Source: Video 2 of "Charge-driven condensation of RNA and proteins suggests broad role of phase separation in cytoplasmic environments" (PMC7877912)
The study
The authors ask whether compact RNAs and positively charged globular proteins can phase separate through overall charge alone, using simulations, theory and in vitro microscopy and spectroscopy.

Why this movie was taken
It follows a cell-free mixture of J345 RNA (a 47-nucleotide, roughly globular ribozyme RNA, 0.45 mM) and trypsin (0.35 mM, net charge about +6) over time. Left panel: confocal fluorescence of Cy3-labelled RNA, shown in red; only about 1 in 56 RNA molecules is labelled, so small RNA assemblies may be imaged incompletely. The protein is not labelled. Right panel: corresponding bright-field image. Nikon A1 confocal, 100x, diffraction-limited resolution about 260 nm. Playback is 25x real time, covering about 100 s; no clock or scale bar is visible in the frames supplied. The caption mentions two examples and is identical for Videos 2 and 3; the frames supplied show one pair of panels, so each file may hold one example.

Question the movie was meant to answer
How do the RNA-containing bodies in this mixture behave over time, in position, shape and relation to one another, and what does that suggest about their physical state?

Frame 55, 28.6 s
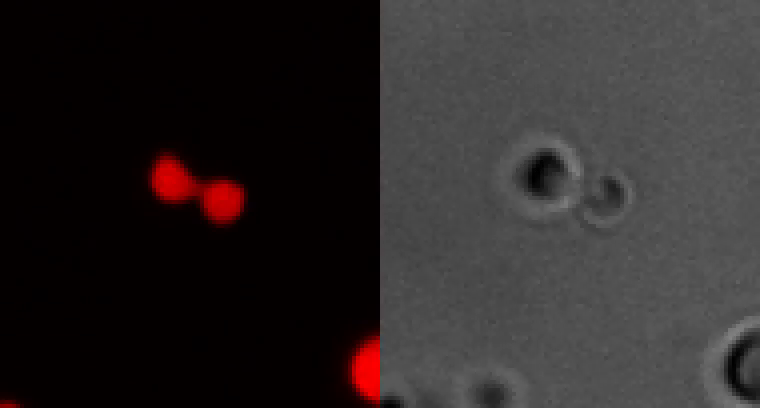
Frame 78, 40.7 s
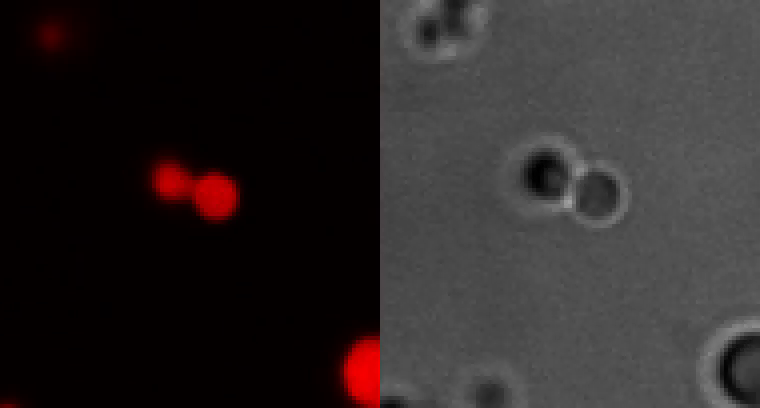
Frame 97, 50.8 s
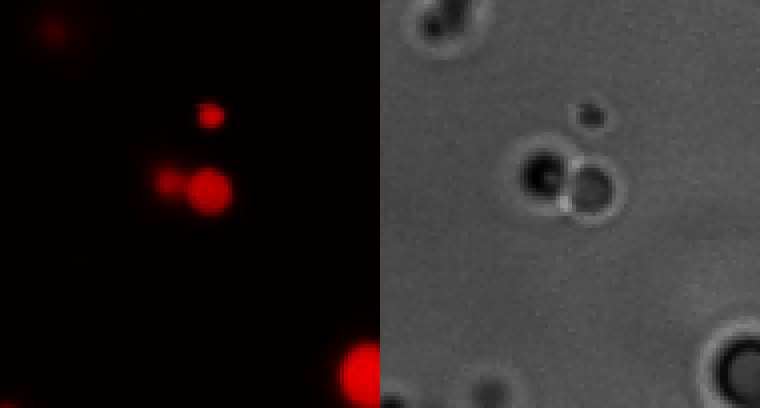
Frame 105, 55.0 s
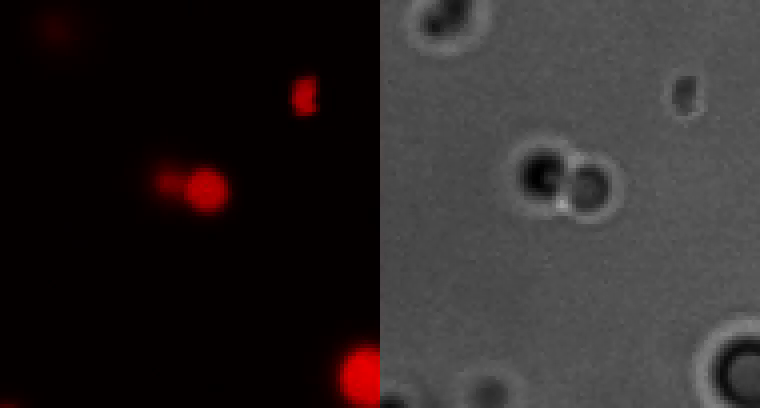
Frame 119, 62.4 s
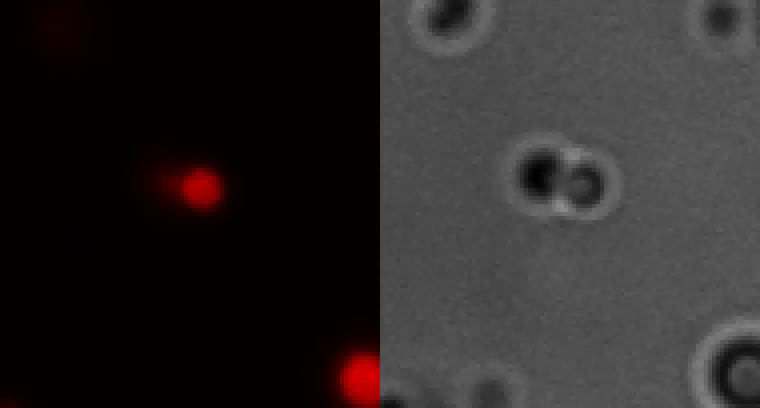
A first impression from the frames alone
The merged body ends where the main body already was, so the pair's centre of mass is apparently not conserved during fusion. By eye, the final bright-field centre lies within a few percent of the initial separation from the main body's earlier centre, while the neighbour makes nearly the whole journey. The earlier notes give a final diameter about 17% above the main body's, so the neighbour would hold over a third of the final volume. A free pair conserving mass should then shift its centre by roughly a third of their separation toward the neighbour. The missing shift needs an outside force, most likely a main body pinned to the glass whose contact line does not move while it swallows a loosely held neighbour. Otherwise the neighbour partly slides over or under the main body, or the volume estimate is wrong. Each option changes what the roughly 70 s joining time measures: with a pinned contact line it would not be a simple viscosity-to-surface-tension time.

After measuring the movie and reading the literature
One fusing droplet stays put, the other travels
In both recorded fusions of RNA-protein droplets, the merged droplet ends where one partner already was, probably because that partner is stuck to a surface, so these movies may not show how two free droplets fuse.

Two free liquid drops of similar size should merge near the middle. In 2 of 2 measurable fusions here they do not. What could not be tested comes first: there is no z-stack, no passivated-glass control and no free pair that completes fusion, so the cause is inferred.

In Movie 2 the bright-field radii are 26.9 and 23.7 px and the separation 56.8 px. Conservation of position predicts a shift of about 23 px toward the neighbour; the merged body shifts about 1 px along that line, or 2%. Its radius, 31.6 px, matches the sum of the two volumes, so the neighbour is not negligible. A synthetic control shows that the outline method recovers shifts from 0 to 53%. Fluorescence agrees in kind but not exactly: 4% by one fit and 19% by a thresholded centroid, against 53% expected. The focus drifts, the channels differ by up to about 10 px, and nominally fixed bodies creep by several px in different directions. The true shift in Movie 2 is therefore uncertain between 2% and 19%.

Video 3 repeats the effect: expected 15-23 px toward the smaller droplet, even counting a third body, and observed 3-10 px the other way. It also shows when holding starts. The larger droplet wanders freely, reaches a stationary dark body at frames 20-22, and stops; jitter falls from several px to about 0.2 px. The smaller droplet then comes in.

The best reading is that one partner is held by a surface, which supplies the missing force. For Movie 2 this is less secure: the main body is still from the first frame, but so is the neighbour, whose jitter is equally small. The idea of a loosely held neighbour is thus not shown by its motion. It may be held through an early bridge, or be attached itself but less firmly. Focus cues suggest that it sits higher and partly rides over the main body, which only a z-stack could settle. A pinned contact line is not shown.

The source paper reports merging over about a minute as evidence of liquid behaviour, and Figure 4M shows the Video 3 endpoint without comment. Rounding still supports liquid behaviour. Whether the minute is altered by the surface is untested. The nearest known result is an adhered water droplet acting as a hinge that shifts the centre of mass; adhesion of condensates to glass is also known. This is a real, ordinary effect in a new material, useful as a caution.

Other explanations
1. Neighbour partly overrides the main body: about 60% likely to contribute; compatible with the leading explanation. Seen: nearly constant radius during travel. Untested: z.
2. Both Movie 2 partners attached, the main body more firmly: about 30%, a variant of the leading explanation. For: equal jitter.
3. Unequal wall drag with no adhesion: about 10%. Against: sudden and lasting stop in Video 3.
4. Third-body effect in Video 3 (the anchor adds volume): lowers expected shift from 21.5 to at least 14.6 px, still opposite in sign to the observed shift; rejected as full cause.
5. Defocus artefact: about 7% as full cause of Movie 2. For: 19% by one red measure, BF-red offsets. Against: other red measure 4%; both channels in Video 3 agree in sign.
6. Negligible neighbour volume: about 3%; merged radius and red discs speak against.
7. Stage drift or unfinished rounding: about 3%.
8. Material draining rather than moving: under 5%; radius nearly constant.

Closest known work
PMC11782698 (passages opened) is nearest: coalescing water microdroplets on superhydrophobic surfaces, where an adhered partner acts as a hinge and the centre of mass moves toward it, while the unadhered reference has no tangential shift. Same symmetry breaking; differs in inertial regime, scale and material. Left as new: 2 of 2 RNA-protein condensate fusions in this paper show it in a viscous system.
PMC11145189 (passages opened): condensate adhesion to glass is a known problem; passivated condensates move freely and anchor points arrest them. No centroid shift in a fusing pair in the passages read.
PMC8514506 (passages opened): fusion time not simply viscosity over tension, for viscoelastic reasons.
PMC10439220 (passages opened): merging on oil-impregnated surfaces; different.
PMC8613291 (listing only): chromatin retards nucleolar coalescence.

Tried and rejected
Far-arc circle fits after frame 130 (body no longer round). Neighbour's early bright-field outline (contrast inverts). Lower-right and top-left bodies as drift controls (cut by the edge and moving). Top-left cluster as a third fusion event (cut by the edge). Jitter as proof that the Movie 2 neighbour is loose: came out against. Anchor volume as cause in Video 3: insufficient. Red-only endpoint (4% or 19% by method). Mobility ratio and capillary velocity (no scale for Movie 2, unknown z).

